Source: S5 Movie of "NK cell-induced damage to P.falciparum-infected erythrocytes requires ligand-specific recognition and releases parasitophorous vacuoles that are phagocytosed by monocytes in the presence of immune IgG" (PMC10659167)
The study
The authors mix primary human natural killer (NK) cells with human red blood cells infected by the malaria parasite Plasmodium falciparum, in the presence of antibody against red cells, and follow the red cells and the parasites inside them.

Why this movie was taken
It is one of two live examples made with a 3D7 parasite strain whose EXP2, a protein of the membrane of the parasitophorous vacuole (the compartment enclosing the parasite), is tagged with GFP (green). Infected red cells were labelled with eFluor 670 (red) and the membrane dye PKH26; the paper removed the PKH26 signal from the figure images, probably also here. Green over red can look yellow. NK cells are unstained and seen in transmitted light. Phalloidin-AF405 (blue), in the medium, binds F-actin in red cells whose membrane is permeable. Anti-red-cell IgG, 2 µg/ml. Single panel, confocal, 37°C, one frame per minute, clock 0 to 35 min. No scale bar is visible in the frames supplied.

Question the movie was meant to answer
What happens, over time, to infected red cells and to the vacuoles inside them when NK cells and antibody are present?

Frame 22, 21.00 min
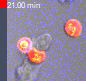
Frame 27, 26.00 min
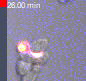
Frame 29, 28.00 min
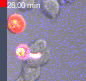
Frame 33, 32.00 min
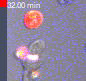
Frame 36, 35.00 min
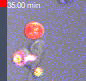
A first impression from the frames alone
The presumed free vacuole does not drift away but stays beside the NK cells for about 11 min. Frames show: when visible (24 to 25 and 30 to 35 min), the body stays within roughly one NK cell diameter of the collapsed host band, while unattached infected red cells drift across the field in the same period. Inference: something holds it. Anti-red-cell IgG should not bind a bare vacuole membrane well, so it may still carry host membrane and IgG, be tethered to the ghost, or be bound or partly engulfed by an NK cell. A vacuole retained by NK cells would remain exposed to further attack.

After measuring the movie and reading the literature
Freed parasite vacuole stays put; cause unresolved
After immune cells broke open one infected red cell, a small parasite-containing body was seen briefly, lost for four frames, and seen again near the same place; another of the paper's movies shows a freed body staying put with no immune cell beside it, so resting on the glass could explain it.

The tests that would name the cause (bare glass in the same preparation, flow, 3D, membrane or IgG stain) are missing and cannot be run here, so the cause is open.

When the third NK cell joins the lower infected red cell, that cell becomes a thin phalloidin-bright band, and one small body carrying EXP2-GFP and eFluor 670 appears on the far side of an NK cell. It is faint at clock 23, bright at 24 and seen at 25 min. It then vanishes for four frames (26-29 min), its signal no greater than an empty control window. A similar body returns at 30 min and is bright from 33 to 35 min. The reader had the place and visible times right, but 'for 11 minutes' joins two sightings: 9 of 13 frames.

Treated as one object, it ends 1.3 µm from where it began, wandering by up to 3.2 µm (positions), with one-minute steps of 0.3-1.6 µm. Loose infected cells take steps of 1-7.5 µm, which overlap at the low end. Calculated free diffusion near glass would be about 10 µm over this time, so some restraint is likely; that is inference from one trajectory.

Across S3, S4 and S5, 3 of 3 released bodies remain near their release sites while visible, but only 2 of 3 remain beside NK cells. In S3 an NK cell drags the ghost off and leaves a vacuole, which the authors call free, on open glass for about 46 min. It was PI-positive and in another preparation, so it is a counterexample, not a matched control.

Evidence for cellular retention is modest. In S4 the vacuole stays 14.5-18.1 px from a ghost and shares its upward shift, but over few steps and with possible stage motion. In S5 the NK outline tapers onto the body at 33-34 min. Against a tether, the band crept left and the body did not follow. During the gap an NK cell occupies the site, but the predicted inverse relation with the neighbouring vacuole was not found.

Anti-RBC IgG binds bare vacuoles very poorly. A leftover host-membrane patch cannot be excluded; a large permeable remnant is less likely, with no blue rise at the body. Uptake is unlikely from the outlines.

The paper reports release and ends its panels at figure time 24. Six searches found no equivalent. This is a real but ordinary detail: a freed vacuole rests near its release site. NK retention and renewed attack are untested.

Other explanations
1) Held by an NK cell (adhesion, or residual host membrane plus IgG), about 25%. For: it abuts NK outlines in f25-26 and 31-36, and the outline tapers to a point at it in f34-35. In S4 the vacuole stays 14.5-18.1 px from the ghost; net shifts are (1.8,-8.0) vacuole, (-3.0,-7.4) ghost, (4.2,-1.9) debris, with step correlation 0.52 to ghost and 0.18 to debris (7 steps, no significance test, stage drift not excluded). In S1 a PI-positive body rides on a moving NK cell but may still be inside its red cell. Against: S3 (1 of 3 bodies) stays put after the NK cell leaves; anti-RBC IgG barely binds isolated vacuoles; the authors expect the CD2-binding part of CD58 to face inside the vacuole.
2) Tethered to the ghost, about 10%. For: similar separation over time. Against: an NK cell lies between body and band, no link is visible, separation varies 5.5-7.7 µm, and blue shows no rise at the body; a small membrane patch remains possible because PKH26 is not displayed.
3) Taken up by an NK cell, under 5%: it lies outside NK outlines in f25 and f34-36; the authors saw no NK phagocytosis of opsonised infected cells.
4) Different bodies before and after the gap, about 5-10%: colour, size and place agree, but the gap cannot be bridged.
The disappearance may be focus or the NK cell lifting the body; the expected inverse relation with the retained ghost's vacuole was not found (Spearman -0.24, p 0.44; green only -0.04, p 0.90).

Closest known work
PMC10659167 (source; opened) is nearest: same event, and S3 Fig shows a freed vacuole remaining where left. What is left as new is only the measured later part of S5: one body near NK cells, seen in 9 of 13 frames. PMC6019063 (opened, selected passages): live imaging of NK ADCC on infected red cells with cell counts; the passages returned describe no vacuole fate. PMC8008054 and PMC3945532 (not opened, openings in search only): NK contact dynamics and serial killing of other targets. PMC5824807 (not opened): membrane rupture in gametocyte egress, no NK cells. Six searches returned no report of NK retention of a released vacuole; this is a limited search.

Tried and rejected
Continuous tracking failed in f27-30 (no signal above control). Z-plane explanation through inverse relation with the retained ghost's vacuole: not found. Whole-frame registration as drift check: shifts up to about 1.7 px but no fixed landmark, so only indicative. Automatic f23 body and band positions rejected because the red cell was intact; automatic positions in f27-30 rejected as noise. S4 debris as stage reference is weak because it changes shape. S3 per-minute steps are noisy because the brightest point in the body changes; images and net shift were used, with the adverse step values reported.

